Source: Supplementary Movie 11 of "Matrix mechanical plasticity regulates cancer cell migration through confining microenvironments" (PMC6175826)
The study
The authors embed human MDA-MB-231 breast cancer cells in hydrogels made of alginate and reconstituted basement membrane. The gels have similar stiffness and nanometre-scale pores but differ in mechanical plasticity, i.e. how much deformation remains after a force is removed. They test whether plasticity affects cell shape and behaviour.

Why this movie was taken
It records actin in cells in the high plasticity (HP) gel; a companion movie shows the low plasticity gel. Cells stably express RFP-LifeAct, which labels actin filaments, and are given medium with serum and 50 ng/mL EGF. Each frame is a maximum intensity projection of a confocal stack. Left: raw RFP-LifeAct signal (white). Right: the same signal in red, merged with bright field. Frames are 5 min apart; the printed clock (h:min) runs from 00:00 to 03:40. Scale bar 10 µm.

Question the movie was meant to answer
How is actin distributed in cells inside the high plasticity gel, and how do its distribution and the cell outlines behave over a few hours?

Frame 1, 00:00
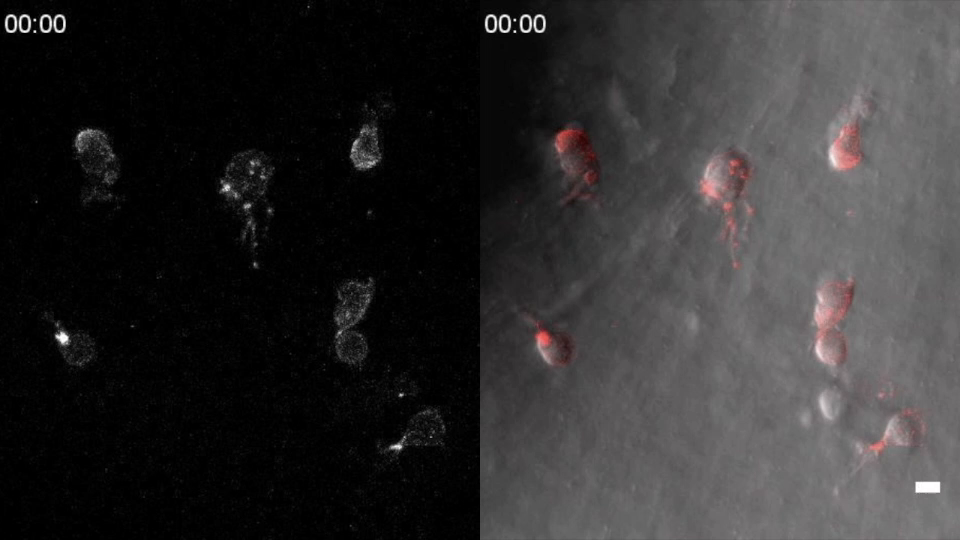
These breast cancer cells sit in a gel whose pores are nanometres wide, far too small for a cell body, so to extend or move they must make room by digesting the matrix or pushing it aside. Alginate is not cut by mammalian proteases, which leaves force as the likely main route. Actin can supply that force in two ways: filaments polymerising against the membrane push outward, while myosin pulling on filaments contracts the cortex and drags on adhesions to the basement-membrane ligands. In a highly plastic gel, part of each deformation should persist, so repeated pushing could open a lasting channel; serum and EGF favour such protrusive activity.

At the start, several cells are already polarised, with rounded bodies and thin processes extending into the gel. LifeAct reports a weak cortical rim but concentrated actin at particular sites: two cells hold an intense focus where a process leaves the body, and the central cell has scattered puncta and a branched, beaded set of processes reaching roughly 30 µm. The upper-left cell instead has more actin at the end opposite its processes, perhaps a contractile rear. Two rounded bodies touch, either neighbours or recent daughters. A single frame cannot show whether any process is growing or retracting.

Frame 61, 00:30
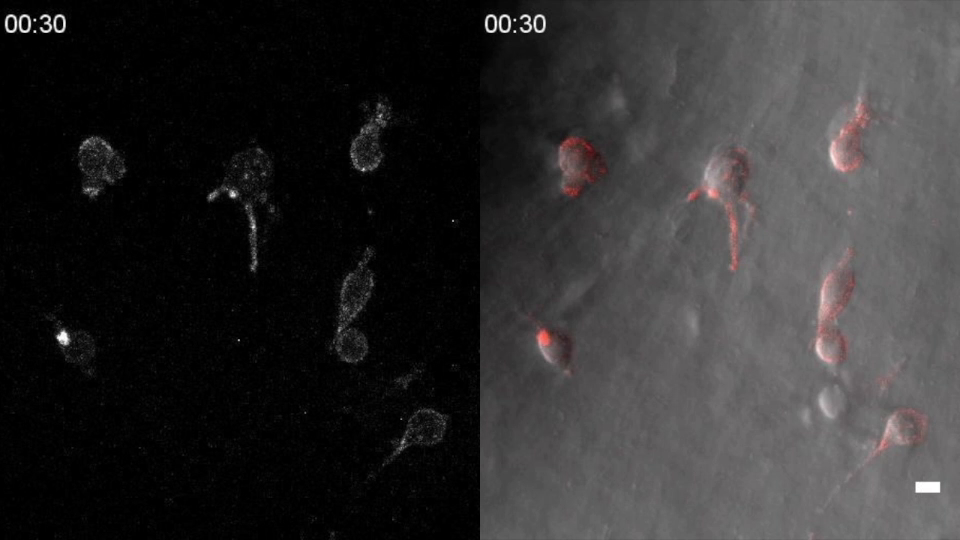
The cells keep remodelling their protrusions over minutes while most bodies stay in place, so actin is being assembled and dismantled locally before any net migration. In the central cell, LifeAct changes from scattered beads to one continuous process within about 15 minutes, yet its tip barely advances; filaments are probably filling and reinforcing an existing channel. On its flank, a thin process reaches out by 00:25, then is replaced by a short, actin-rich stub, suggesting retraction after a failed probe.

The upper cell of the touching pair reaches roughly 12 µm further into the gel: its body elongates first, by 00:10, then its free end narrows into a fine tip after 00:20. The upper-right cell gathers a focus at the neck of its process at 00:20-00:25, then spreads actin along it, whereas the upper-left cell shortens into a lobed shape, and its actin-rich rear loses its dominance.

Actin foci differ in lifetime: the lower-left one persists, but the lower-right one has dispersed by 00:30. That cell's slender process was already about 26 µm long in bright field at 00:00, mostly with little LifeAct, and has grown to about 34 µm, so the focus spreads into a strand that was there before it. Whether the foci push or pull remains unresolved.

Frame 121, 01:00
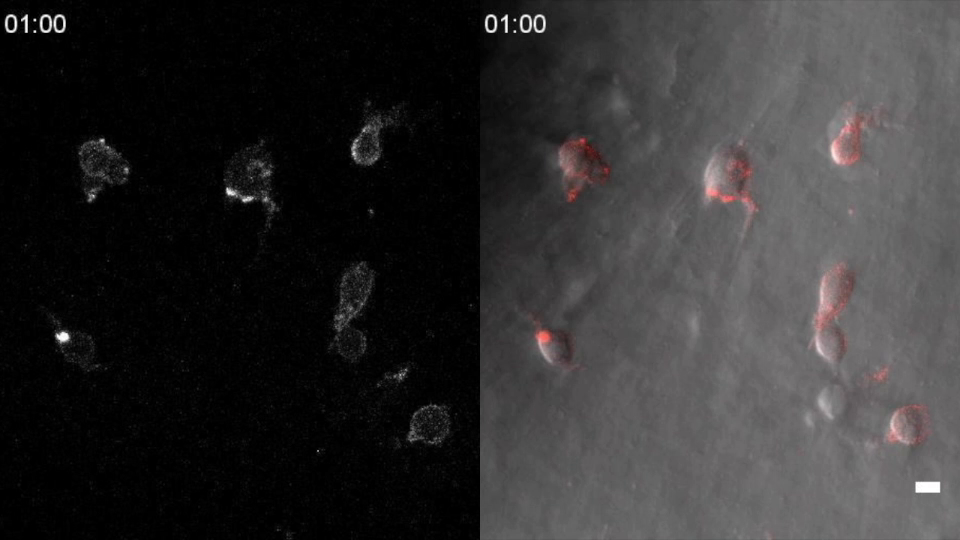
Retraction now dominates: several cells withdraw long processes while their bodies barely move. The central cell's main process holds its length until about 00:35, loses roughly 12 µm in the next five minutes, then shortens more slowly and is absorbed by 01:00. LifeAct concentrates at the shrinking tip, then in a bright band at the process base. This suggests actomyosin contraction after the tip lost its grip, although compaction of existing filaments could also brighten the signal. The earlier reading of this actin as reinforcement is therefore weakened; it may have been loading the process for contraction. Meanwhile the thinner neighbouring process does the opposite and lengthens by roughly 10 µm from 00:40 to 01:00, as a strand faint in LifeAct, so one cell retracts and extends adjacent processes at once and the two are controlled locally.

The lower-right cell draws back its slender process between 00:30 and 00:45, leaving bright remnants along the old line that vanish by 00:45. It gathers actin at a stub by 00:50 and rounds up, with no open channel visible behind it. The pair's upper cell blunts its free end by 00:55, and the upper-left cell extends a short, punctate process. The lower-left focus outlasts all this, unlike the transient actin at retracting tips.

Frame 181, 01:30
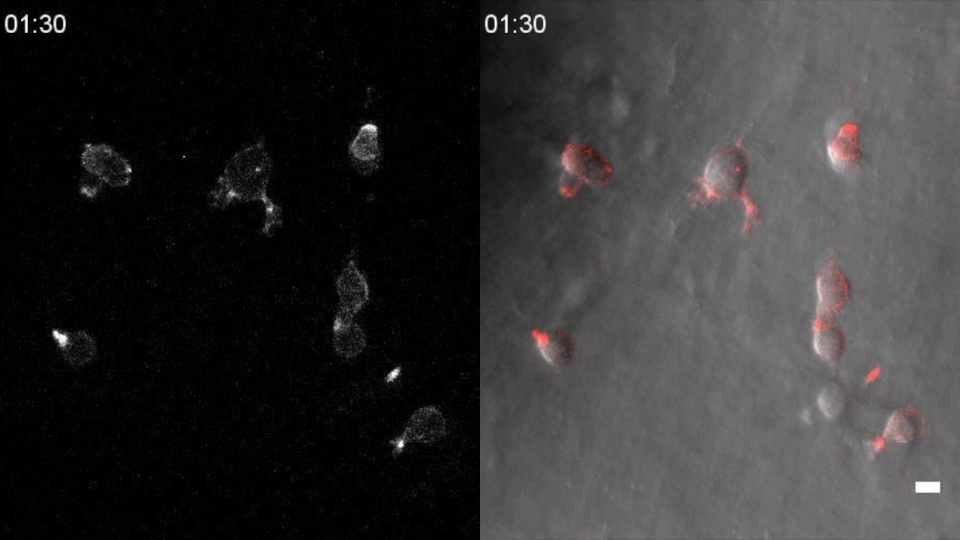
The cells re-protrude from the side where they had just retracted, as though those sites remain primed or the plastic gel keeps an opening there; local signalling could explain it equally well. In the central cell, the bright basal band disperses by 01:05 and a short forked process emerges by 01:10, pulls back into a focus by 01:20-01:25, then spreads into branches again. Its neighbouring process loses about 9 µm of its thin outer strand between 01:00 and 01:05, then persists as a shorter, actin-rich process with side spikes. The lower-right cell, round at 01:00, regrows a process of roughly 10 µm on its former process side by 01:20, then draws it back to a stub as actin condenses into an intense focus at 01:30.

The upper-right cell does the reverse: its process brightens by 01:15, collapses within about 10 minutes and becomes a broad actin cap, consistent with contraction. At its opposite end, by 01:30, a dim lobe swells beyond the old cortical rim, so contraction at one pole is probably pushing cytoplasm into a bleb-like bulge at the other.

The lower-left focus elongates outward, perhaps a slow push, though its body does not follow. An isolated actin-rich structure near the lower-right cell also compacts, but its parent cell is unclear. Repeated cycling still yields little body movement.

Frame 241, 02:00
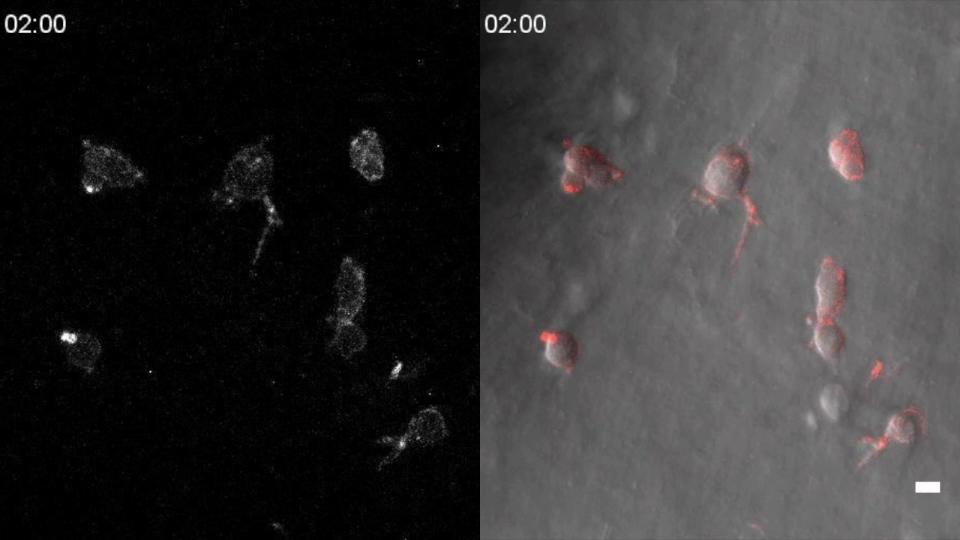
The cells have swung back to protrusion, and dense actin foci give way to thin, dimmer processes as these lengthen. This suggests a stored filament mass is dismantled or spread while new growth proceeds at the tip. The central cell's remaining process lengthens by roughly 18 µm, mostly between 01:35 and 01:50, then creeps. It follows, to within about 1 µm, the line of the faint strand this same process sent out before 01:00 and withdrew by 01:05, so the cell is re-using a path it had already made. A lasting opening in the plastic gel would explain that; a surviving thread too faint to see could as well. The lower-right cell's tip focus disperses as its process extends by 01:45-01:50, within about 2 µm of its earlier process line, and it ends forked. Such speed suits polymerisation, perhaps into gel already loosened.

The upper-right cell's dim lobe grows past its old rear cortex, which is left as a transverse band across the cell at 01:40-01:50. Cap and band then fade, and by 02:00 actin is spread fairly evenly between the two ends, consistent with a new cortex forming around the bulge.

The isolated structure spreads by 01:40 and recompacts by 01:55, so it is active rather than inert debris.

The lower-left focus compacts again, weakening the idea of a slow push, and shifts about 3 µm together with its body, keeping its distance. Other bodies barely migrate.

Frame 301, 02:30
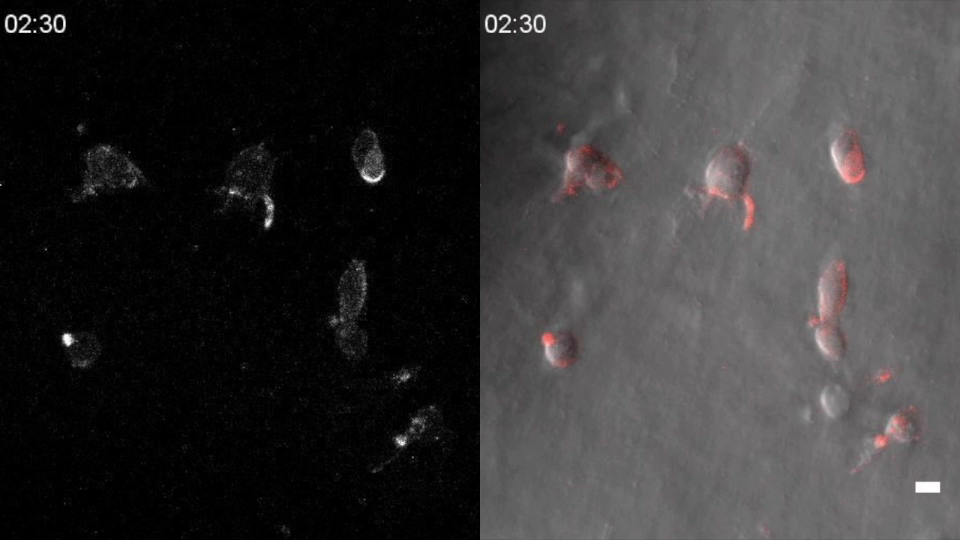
The central cell is retracting again, but more slowly than the first time. The process holds until about 02:05, then shortens by roughly 18 µm, fastest between 02:10 and 02:15, with retraction slowing by 02:30. As it shortens, LifeAct changes from a thin, dim strand to a thick, bright stump, and actin also gathers along the adjoining cell edge. Myosin-driven retraction that compacts existing filaments would explain both, though new assembly may add to the signal. A side process from that edge reaches out by 02:10-02:15 and is withdrawn by 02:20, then fine new ones appear.

The upper-right cell pushes its lower lobe outward: by 02:05 an actin band crosses a narrowed waist, and its centre shifts about 6 µm by 02:10, then returns by 02:20. The band disperses by 02:15 without division. Actin then fills the upper lobe beside a dim lower one at 02:20 and, by 02:30, forms a crescent at the lower end, so its contractile polarity is probably unstable.

The lower-right cell draws in one branch of its fork, which brightens by 02:25 and ends as a focus at the process base at 02:30, while the other slender branch stays extended. The upper-left cell releases a small actin spot that is clear of its edge by 02:20, either a shed fragment or the tip of a process too thin to see. The lower-left focus persists.

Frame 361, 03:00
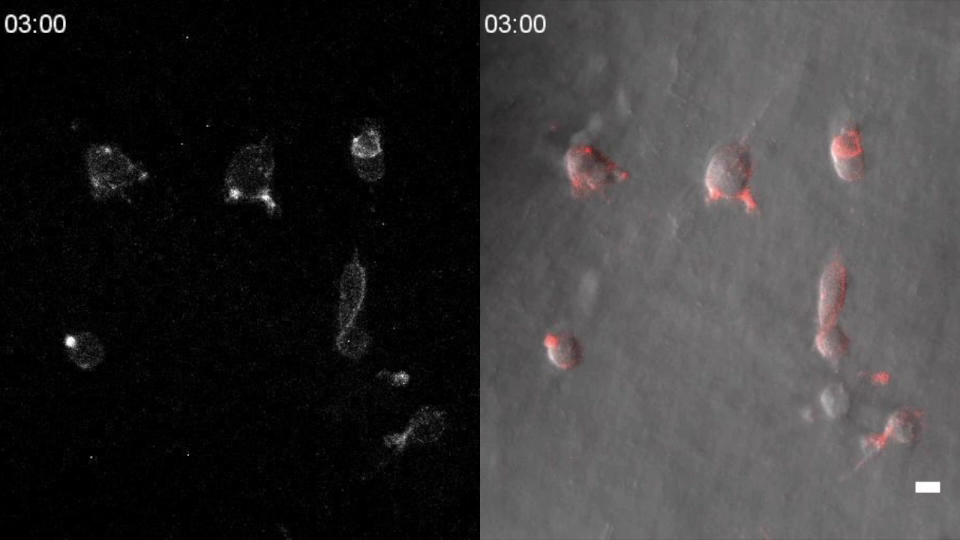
The upper-right cell now looks like an oscillator: its actin-rich cortical domain switches from one end to the other without the cell leaving its place. LifeAct fills one lobe below a narrowed waist at 02:35-02:45 and forms a broad crescent at the lower end at 02:50, as the whole cell draws up by about 3 µm without shortening. Within the next five minutes the pattern reverses: a dim, round, thin-rimmed lobe stands at the lower end at 02:55, and by 03:00 actin fills the upper lobe, ending in a sharp curved rim. In other cells, cortical contraction raises pressure and drives cytoplasm into actin-poor blebs (PMC6158345); that is probable here, but myosin and flow are not seen. Ordinary blebs expand in 10-30 s and retract in 1-2 min (PMC4632591), so these lobes, visible in successive frames, are slower or are renewed between them.

The central cell finishes its slow withdrawal, shortening the stump by several micrometres, and by 02:55 gathers actin into two foci at the bases of its processes. The lower-right cell instead disperses its base focus within 5-10 minutes while its process persists, so actin accumulation there does not commit it to retraction. The pair's upper cell sends out a fine tip by 03:00. The upper-left cell's detached actin spot hovers roughly 10 µm from its edge and fades. The lower-left focus remains stable.

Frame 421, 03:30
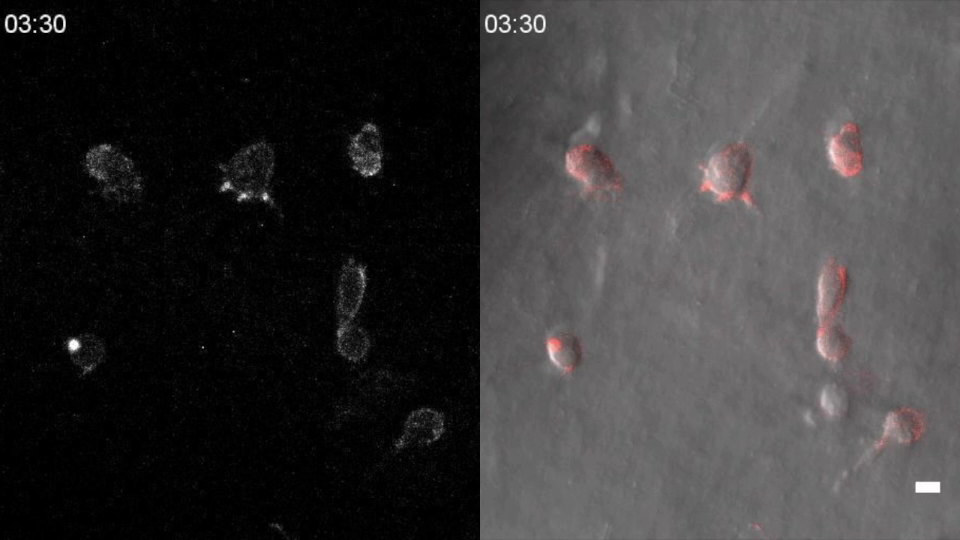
The cells stay in the protrude-and-withdraw regime, with contractile actin clusters forming and dissolving over 5-15 minutes. The upper-right cell's actin passes back to the lower part by 03:05, refilling the lobe that was dim, and concentrates at the lower end by 03:10-03:20. At 03:25 a dim lobe bulges beyond a curved actin band, probably the old cortex again, and by 03:30 actin has spread more evenly though still favouring that end. Each reversal therefore takes about five minutes or less, and the cell again stays in place; the swing to the upper end does not recur here, so the cycling is irregular rather than clock-like.

The lower-right cell briefly gathers a bright focus on its process at 03:05, then disperses it by 03:15 while the slender process stays out, so strands can outlast actin clusters. The isolated structure also compacts at 03:05, then spreads into a faint, broad patch, perhaps a lamella of a cell mostly out of view.

The pair's upper cell loses its fine tip by 03:05, leaving a briefly actin-capped, blunt end. The upper-left cell's beaded process is withdrawn by 03:30. The central cell keeps its basal foci and adds short flank spikes. The lower-left focus moves about 2 µm by 03:15, but its body moves the same way by more than 1 µm, so this does not tell pulling from pushing.

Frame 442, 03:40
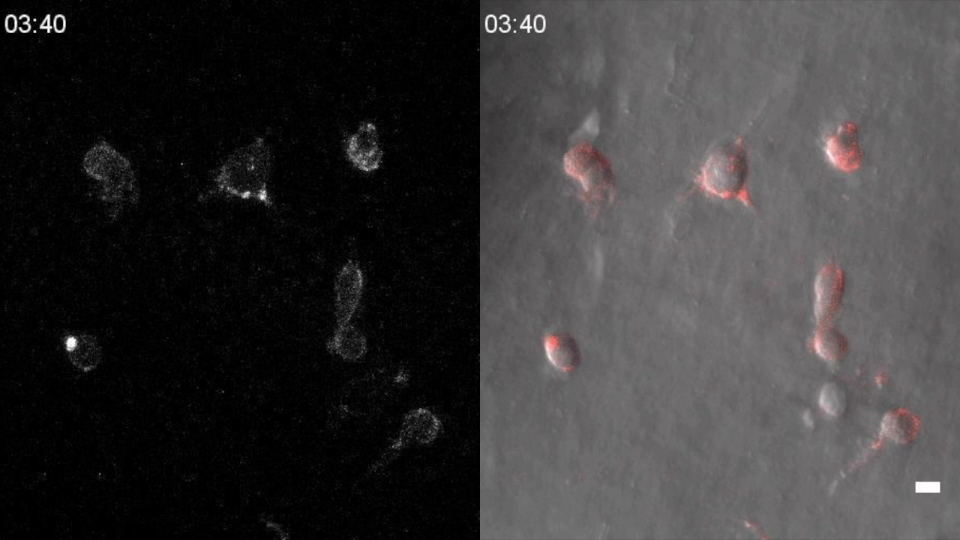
The cells end the movie still probing the gel without migrating far. In the central cell, LifeAct disperses from the flank focus by 03:35 as fine spikes appear there, and by 03:40 one has become a thin strand of roughly 10 µm. A strand of similar length also leaves the remaining process at 03:35 and is drawn back by 03:40. A small tip on the opposite side, in line with a faint track in the gel, is out again. This fits reuse of openings left by earlier protrusions, although the tracks could instead be surviving thin processes or gel texture. The cell keeps its other bright focus at the remaining process base, so neighbouring sites are controlled separately.

The upper-left cell sends a faint, punctate fan of actin from the pole beside its withdrawn process, about 16 µm from that process's last focus, so it has opened a neighbouring site rather than re-used the same one. The lower-right cell gathers cortical foci by 03:35 and loses them by 03:40, while its process, about 27 µm long in bright field, lies within about 3 µm of its first one. The upper-right cell's actin still favours its lower end, and the isolated structure recompacts. The lower-left focus outlasts the whole recording, so it is probably a stable assembly, its function unresolved.

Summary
These breast cancer cells probe a gel they cannot enter without making room, probably by force because mammalian proteases do not cut alginate. Actin polymerisation likely extends processes and actomyosin contraction likely withdraws them, though neither myosin nor force is seen. At 00:00 several cells are already polarised, with weak cortical actin and dense foci at process bases. The central cell forms a continuous process by 00:30 and withdraws it by 01:00 while a neighbouring process lengthens. It pulls that one back by 01:05, re-extends it by roughly 18 µm along the same line between 01:35 and 02:00, then draws it in from 02:05 to 02:55 as LifeAct condenses into a bright stump. By 03:40 it is sending out new strands. The lower-right cell withdraws a process of more than 30 µm, rounds up by 01:00, and regrows one along nearly the same line that lasts to the end. The upper-right cell loses its process by 01:25 and then swings actin between its ends while dim, bleb-like lobes bulge and refill. The lower-left focus persists throughout. Bodies reshape but end no more than about 7 µm from where they began.

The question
For these few cells, the movie answers the descriptive question clearly. Actin is uneven: a dim cortex carries bright foci, caps or bands, mostly at process bases, retracting tips or contracting ends (00:00, 01:00, 03:00). Most concentrations turn over within 5-15 minutes, and outlines change with them, from elongated to rounded and back (lower-right cell at 00:00, 01:00 and 02:00). Long processes are often thin and dim, so LifeAct alone understates them, whereas retracting ones thicken and brighten (central cell, 02:00-03:00). In the low plasticity companion movie, cells stay round for 85 minutes with cortical puncta, and almost none has actin reaching more than 8 µm beyond its body, against about a third of cell images here over the same period. That comparison fits a role for plasticity, but it is one field of each gel. Mechanism is only partly addressed, because projections flatten depth and neither myosin nor matrix displacement is shown.

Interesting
First, the upper-right cell's actin domain reverses ends within about five minutes (02:50-02:55, 03:00-03:05), at irregular intervals, and dim lobes bulge beyond a sharp actin rim (01:40, 03:00, 03:25). This could be cortical contraction pushing cytoplasm into bleb-like lobes that then rebuild a cortex. I am confident of the switching in this one cell, but not of the mechanism. Imaging RhoA activity, myosin and a membrane marker at seconds per frame, with blebbistatin or ROCK inhibition, would test it.

Second, the lower-left focus outlasts the process beyond it, which is visible at 00:00 and faint at 01:00 but gone by 02:00. It then shifts a few micrometres together with its body. It could be a stable contractile or adhesive assembly, or an inert aggregate. Its persistence is clear, its identity unknown. FRAP would measure turnover, and cortactin, paxillin and myosin labels would separate the candidates.

Third, cells re-protrude along paths they had used: the central cell's second long process retraces the first strand to within about 1 µm (01:00 and 02:00), and the lower-right cell's later process lies within 2-3 µm of its first (00:30, 01:45, 03:40). Lasting openings in the gel, threads too thin to see or persistent cell polarity could explain this. My confidence in the retracing is good, in its cause low, as there are two cases. Fluorescent gel or beads would reveal channels, and comparing re-use in low plasticity gels would test the matrix's role.

